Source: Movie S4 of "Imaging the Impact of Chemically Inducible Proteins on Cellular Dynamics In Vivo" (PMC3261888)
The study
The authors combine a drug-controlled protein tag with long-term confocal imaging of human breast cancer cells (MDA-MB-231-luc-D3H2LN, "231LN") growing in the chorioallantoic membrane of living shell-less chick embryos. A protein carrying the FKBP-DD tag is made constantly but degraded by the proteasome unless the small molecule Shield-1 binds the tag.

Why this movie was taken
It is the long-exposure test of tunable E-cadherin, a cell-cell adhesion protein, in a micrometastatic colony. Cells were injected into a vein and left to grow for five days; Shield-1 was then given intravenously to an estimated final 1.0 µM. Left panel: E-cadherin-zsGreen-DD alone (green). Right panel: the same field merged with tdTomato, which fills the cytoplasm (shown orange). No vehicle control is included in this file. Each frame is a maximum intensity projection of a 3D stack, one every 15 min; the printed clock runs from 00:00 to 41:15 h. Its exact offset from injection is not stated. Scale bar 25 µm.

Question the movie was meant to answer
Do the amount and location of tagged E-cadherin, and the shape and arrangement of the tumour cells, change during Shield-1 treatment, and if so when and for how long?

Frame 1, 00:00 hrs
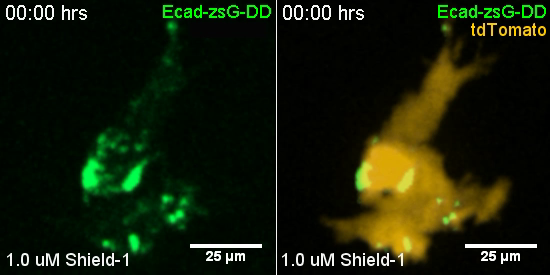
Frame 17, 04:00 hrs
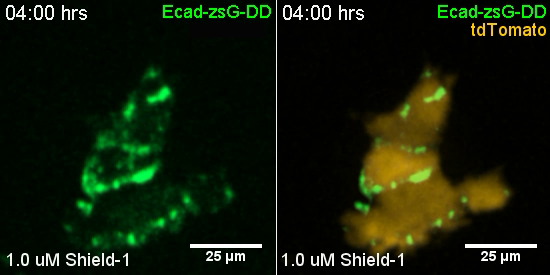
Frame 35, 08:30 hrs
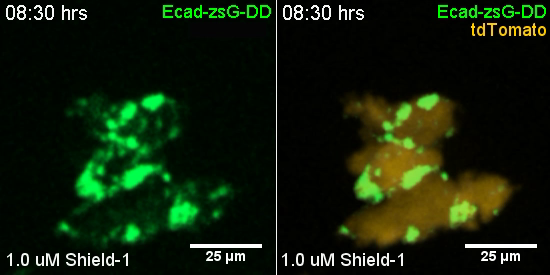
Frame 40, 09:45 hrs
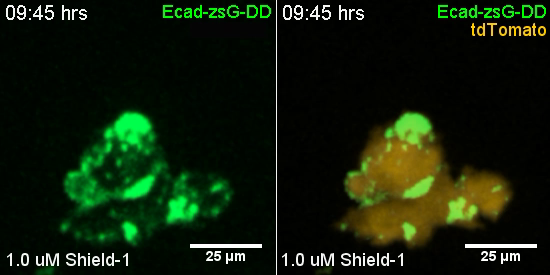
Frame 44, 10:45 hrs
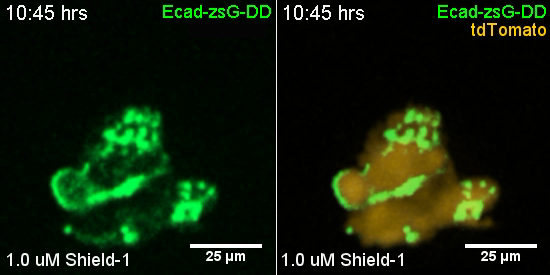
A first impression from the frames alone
The flank lobe arises at a long-standing E-cadherin patch that already looks rounded before the abrupt 09:45 event. Seen: the outer of the two starting patches sits at this corner of the middle cell at 00:00. The corner stays enriched through the remodelling, becomes a rounded, mottled body by 08:15 (frame 34), and occupies roughly the place where the rimmed lobe appears at 09:45. The lobe then enlarges for hours. The notes treat the lobe as new at 09:45. Inference: a small cell or a large cell fragment may have been tucked against or under the middle cell from the start, with the patch as its contact, and the contraction exposed it. Alternatively the E-cadherin-rich membrane patch was a weak or folded cortex that was pushed out as a lasting lobe and later filled with cytoplasm. Growth from a small lobe to a cell-sized body with a dark centre is unusual for a bleb, but could simply be a cell moving into view.

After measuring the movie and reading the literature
E-cadherin-marked cell corner balloons into a lasting lobe
In one tumour colony, a cell corner rich in an adhesion protein for nearly ten hours became a smooth round lobe within 15 minutes and kept growing for hours, but whether the protein patch caused this, and whether the lobe is part of that cell, could not be tested.

The decisive tests cannot be run on this file: it is a projection, with no nuclear label, no cell-specific colour and no perturbation. What follows is one event in one cell.

The middle of three overlapping tumour cells carries E-cadherin on its free left corner from the first frame. The first reader said the later lobe arises there, that the corner was already rounded at 08:15, and that a hidden cell or weak cortex explains it.

The place holds up. The lobe points along the border of two sectors that rank among the three greenest of twelve round the cell throughout frames 1-39, and its centre falls on the last patch peaks. The patch is reshaped meanwhile from blob to strip to corner.

The earlier rounded body does not hold up. Frame 34 is one roundish moment in green; frames 36-39 taper again, and corner tdTomato is thin, 60-78 against 131-142 in the cell at frames 34-38. At frame 40 a 10.6 um circle fits, reaching 14.6 um by 10:45. The edge advances about 6.5 um in 75 minutes as the colony top drops and the lower cell stays still.

I lean to an outgrowth of the middle cell, because the thin corner showed no prior body and the neck lacks the bright band seen at the true middle/lower contact. Several measurements cut the other way. Red dips at the neck. The lobe is dimmer than the middle cell at first and brighter later. Green in the corner window rises 37 per cent over frames 39-44, so simple spreading of the patch is not enough, although clipping blurs this. The edge had stood as far out at the start, before withdrawing. A cell emerging from behind or outside the stack remains a serious rival. The later left body has a nucleus-like dark area, but frames 97-99, when outlines vanish, break the track.

Causation by the patch is untested. By eye, the apex and right tip also carry green and round up without making such a lobe, and the bottom-edge spot makes none. None of five other movies repeats it, and none offers the same dose and protein in vivo.

Figure 7A prints the patch and lobe without comment. Stable blebs driven by contractility and E-cadherin control of bleb position are published. What remains is a single clear but unexplained example.

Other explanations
1. A small cell or fragment tucked behind or under the middle cell, exposed by contraction: about 28%. For: neck dip in tdTomato, brightness different from the middle cell, final size and nucleus-like centre. Against: the thin corner held only 60-90 red at frames 34-39, where a projection would show a bright body lying there; no bright neck junction. Progressive growth fits gradual emergence too. Not excluded behind the bright cell or outside the stack.
2. Part of the upper or lower cell, or rearrangement in depth: about 9%. For: at frame 40 the lobe's red is close to the lower cell's. Against: it soon exceeds it, and the middle/lower green contact stays in place; upper-cell brightness not measured.
3. Drift, focus or splice artefact: about 3%. Against: lower cell stationary, lobe persists and grows.
4. Chance or shared cause for patch and lobe, compatible with 1 and 2 or the main reading: free ends carry E-cadherin and free ends round up. By eye, three of four marked free-edge sites rounded but only one ballooned, so a patch is not sufficient. A weak or folded cortex is untested.

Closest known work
PMC4328143 (opened, passages; nearest for the lobe): raised contractility turns zebrafish progenitors into stable-bleb cells with a large spherical front; E-cadherin is dispensable for their migration. Same: long-lived large round protrusion linked to contractility. Differs: motile cells, no E-cadherin-marked site.
PMC7588466 (opened, abstract and introduction passages; nearest for E-cadherin and site): E-cadherin confines bleb formation to the front of germ cells by impeding actin flow. Differs: single migrating cells, no patch becoming a lobe's coat.
Left as new: one example, in an E-cadherin-induced tumour colony, of a marked free corner becoming a rimmed lasting lobe.
Abstracts only: PMC6391022 (bleb filling by cytoplasmic inflow at constant volume); PMC13213987 (bleb-base invaginations, Caveolin-1/Piezo1, formed during growth); PMC9016622 (thrombin-induced blebbing in MDA-MB-231); PMC2656544 (E-cadherin in MDA-MB-231 gives aggregation and epithelial shape).

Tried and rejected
Watershed of the lobe found no separate maximum even at frames 40-51 where a lobe is visible, so its negative at frames 35-39 was not used; circle fits, which find the visible lobe, replaced it. Fits after about frame 62 (25-28 um) were dropped as unreliable. Panel registration gave inconsistent offsets (-2, 2, 5 px), so rim-to-cytoplasm distances were not used, and red/green positions may differ by a few pixels. The automatic dark-nucleus search failed (fell on background after frame 100, no clear nucleus before); the nucleus-like area rests on a check by eye. An earlier wording that the window green stayed constant was withdrawn: it does so only over frames 39-41.

